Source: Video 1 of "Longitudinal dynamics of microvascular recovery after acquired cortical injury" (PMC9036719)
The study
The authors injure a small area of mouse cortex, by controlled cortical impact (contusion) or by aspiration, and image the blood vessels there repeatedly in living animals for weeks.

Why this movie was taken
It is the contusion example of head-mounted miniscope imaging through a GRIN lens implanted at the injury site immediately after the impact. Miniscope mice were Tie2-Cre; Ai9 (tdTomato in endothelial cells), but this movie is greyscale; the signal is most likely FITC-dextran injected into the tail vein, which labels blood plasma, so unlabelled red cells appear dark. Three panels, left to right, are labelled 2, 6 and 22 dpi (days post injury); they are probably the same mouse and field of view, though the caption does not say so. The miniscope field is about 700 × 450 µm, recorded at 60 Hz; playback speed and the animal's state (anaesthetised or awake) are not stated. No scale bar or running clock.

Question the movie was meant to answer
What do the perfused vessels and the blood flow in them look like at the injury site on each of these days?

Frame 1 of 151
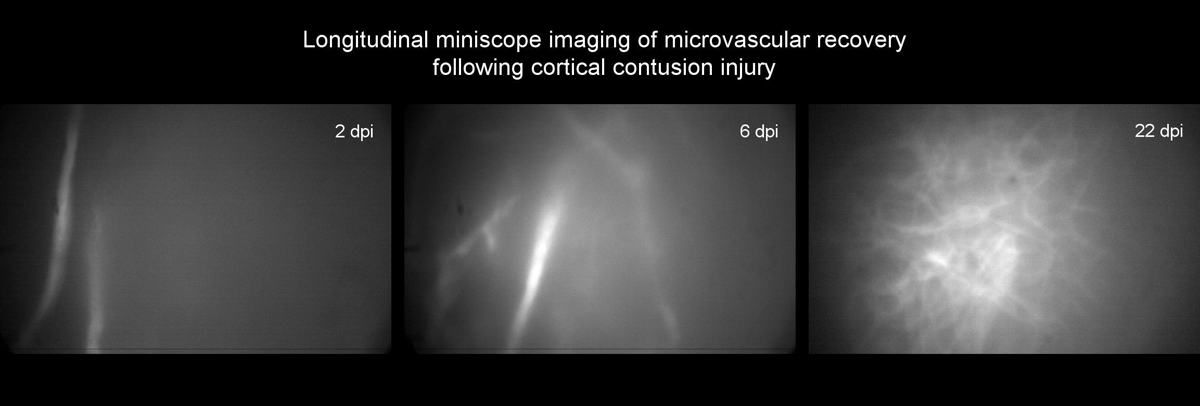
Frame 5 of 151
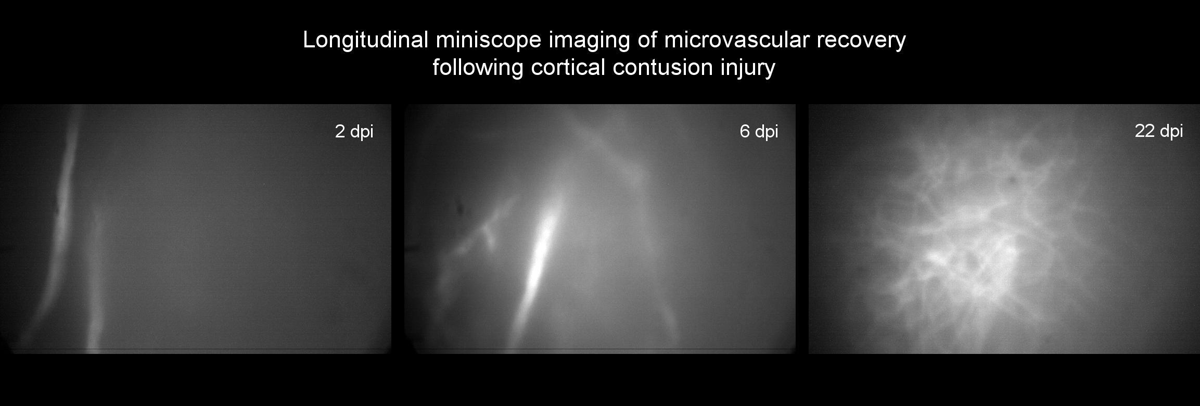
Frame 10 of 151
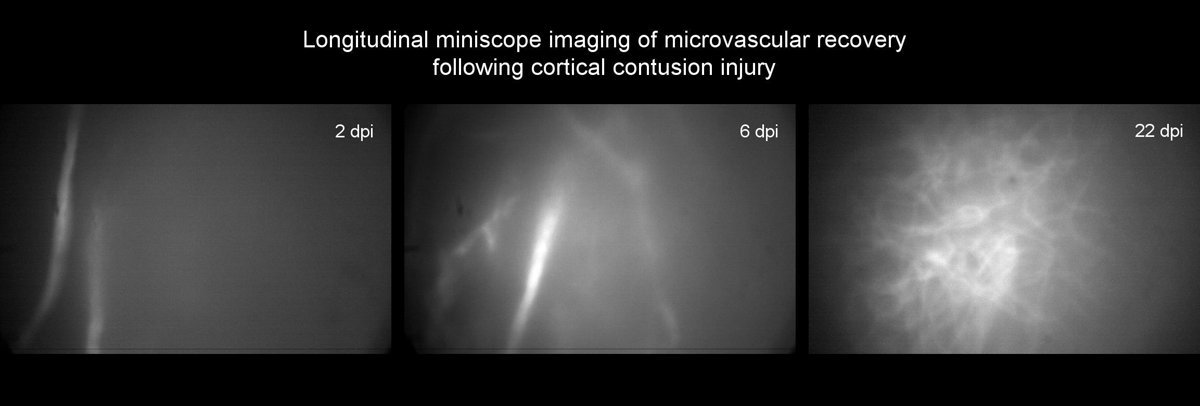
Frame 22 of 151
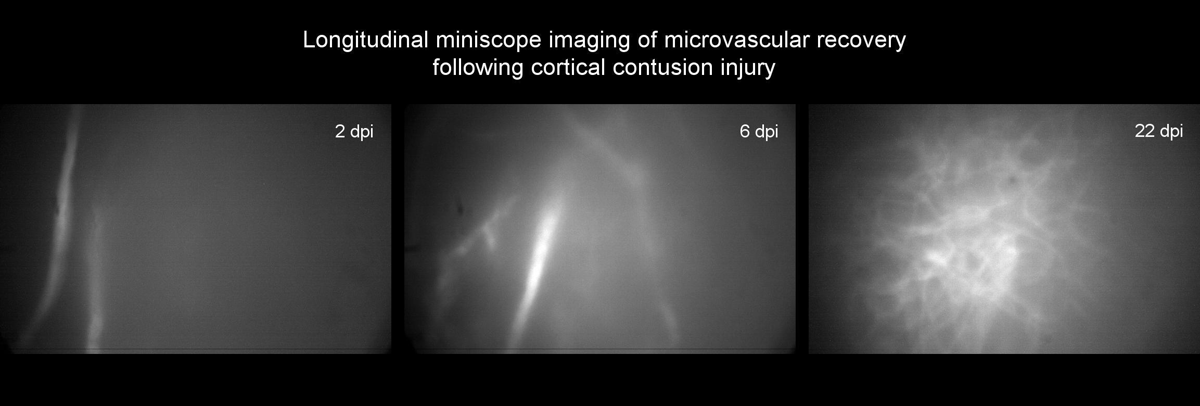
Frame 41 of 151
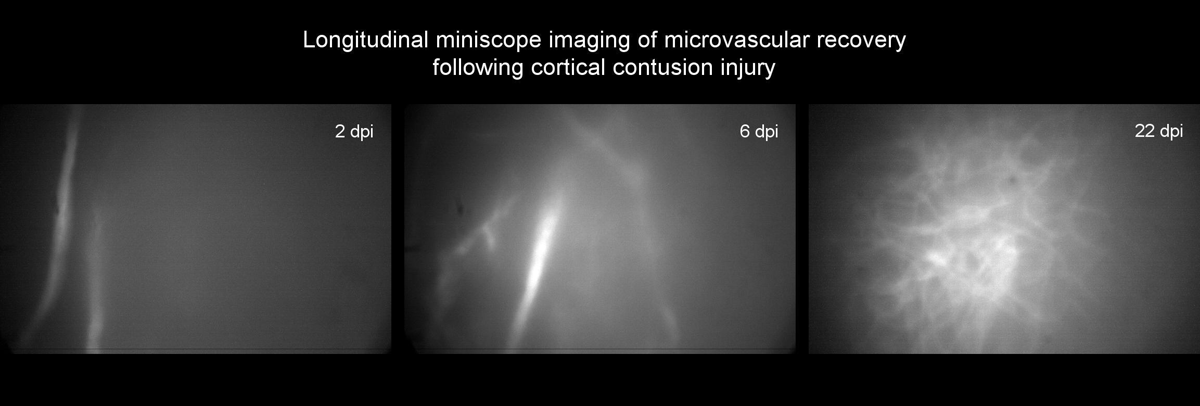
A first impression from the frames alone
The 22 dpi vessels form a radial tangle around a dense core, unlike ordinary cortical capillary bed. The frames show crowded, overlapping vessels in the centre with branches extending outward on several sides, where only sparse, long vessels were resolved at 2 and 6 dpi. Normal cortical capillaries form a fairly even mesh fed by spaced arterioles and venules. A convergent layout could mean vessels growing in from the rim and meeting, a glomerulus-like overgrowth driven by hypoxia, a large penetrating vessel seen end-on with its branches, or granulation tissue formed against the implanted lens. The last would make it partly a response to the lens rather than to the contusion. Central brightness is exaggerated by the optics, but the radial branch orientation is harder to explain that way.

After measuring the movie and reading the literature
Regrown vessels form a mesh, weakly radial
In one mouse three weeks after a brain bruise, the imaged spot is filled by a crowded looping mesh of blood-carrying vessels, with only a weak, uneven outward lean rather than a true starburst around a dense core.

What could not be tested comes first. No file contains a lens-only control at this age that can be measured, a depth stack, or a stain, and flow direction failed its own positive control in 3 of 4 segments. The cause of the pattern is therefore inferred, and everything below concerns one mouse.

By 22 dpi, a field that held two edge vessels at 2 dpi is filled with crowded vessels. The variance map lights up loops and arms, as moving blood would. The raw picture suggests a knot with rays. With the broad glow divided out, it is mainly a polygonal mesh, closed loops included in its middle.

Vessel direction was scored so that a starburst gives 1. A synthetic starburst scored 0.997, five random meshes -0.07 to -0.02, and the 22 dpi network 0.13 around its bright core and 0.19 around the field centre, with overlapping ranges (0.21 and 0.27 by a second method). This is a weak lean above the block null, absent in some sectors, near zero within 80 pixels, strongest at 110-140. The core keeps a rough one-third density excess after normalisation.

Several results limit my reading. The 22 dpi glow is 44 pixels from the 2 dpi brightness peak, so fixed illumination does not fully explain the core. Radial vessels are not narrower than tangential ones, against simple optical smear. Aspiration at 12 dpi gave a borderline 0.10, overlapping the contusion value, while 62 dpi gave 0.00. The null treats distant vessel pieces as independent and so flatters significance.

The paper supplies the missing days. In Fig. 2E polygons appear mid-field by 8-11 dpi, attached to earlier trunks, and fill in by 13 and 17; the authors trace 22 dpi as a mesh. They describe a dense, tortuous, looping superficial plexus by vessel painting, miniscope and two-photon. I found no mention of a radial layout; Figs 7-9 and S1 were read only as legends. These images argue against closure from the rim or a single end-on vessel, without excluding them.

A lens contribution is open: the view reaches 50-100 um below a lens on freshly injured cortex, and shams were uninjured. Window surgery alone causes surface vessel growth in another study.

Commitment: the abnormal repair plexus already reported, with its core-and-rays look exaggerated (about 60%). A biologically directed radial fringe has about a 10% chance.

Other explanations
(a) Ingrowth from the rim meeting centrally, 12%. For: early vessels enter at the left edge and run obliquely; lean strongest 110-140 px out. Against: by 8-11 dpi polygons already lie mid-field, joined to 6 dpi trunks; the lesion rim is probably outside a 700 x 450 um field within a 3 mm impact. Growth direction was not tracked. (b) Lens-interface granulation or meningeal regrowth, 35% as an overlapping contributor. For: lens placed on injured cortex at once, imaging only 50-100 um below it; window surgery alone causes superficial vessel growth. Against: sham vessels under a lens stay stable, though their cortex was uninjured; dense plexus also under a coverslip without GRIN lens, itself an implant. Test missing: lens into uninjured cortex. (c) Penetrating vessel end-on, 8%. Against: several loops with dark centres in the core, index 0.06-0.09 within 80 px. Test missing: flow direction (failed). (d) Glomeruloid overgrowth, 3%. Against: open mesh hundreds of um wide; plotted TBI junction counts mostly at or below control, read by eye. No pericyte stain. (e) Optical artefact as main cause of the lean, 10%. For: best centre near field centre; strong astigmatism in other, longer two-photon GRIN endoscopes. Against: widths of opposite sign, aspiration 62 dpi null; but aspiration 12 dpi is borderline positive, so this is not decisive.

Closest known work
Nearest, opened: PMC9036719 (source), same field, reports and plots the dense abnormal looping plexus; only the weak radial index is left unreported. Opened in passages: PMC6991888, superficial vessel growth after window surgery with or without electrode, no contusion and no radial pattern in the passages read; PMC12048154, GRIN astigmatism and dim edges, longer two-photon endoscopes. Not opened, search listing only: PMC5427893 (acute vessel loss after impact), PMC8261523 (skin wound revascularisation).

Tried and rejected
Skeleton junction counts rejected: tracing gives 111 false junctions in the nearly empty 2 dpi panel. Flow direction rejected: 1 of 4 positive controls. Width-by-direction smear test went against optical smear; biased by contrast selection. A check crashed and was rewritten as a check. Figure files not readable by script, so no radial index for 8-17 dpi or sham. Searches for radial revascularisation, glomeruloid vessels after TBI and GRIN-lens vascular response gave no direct match.

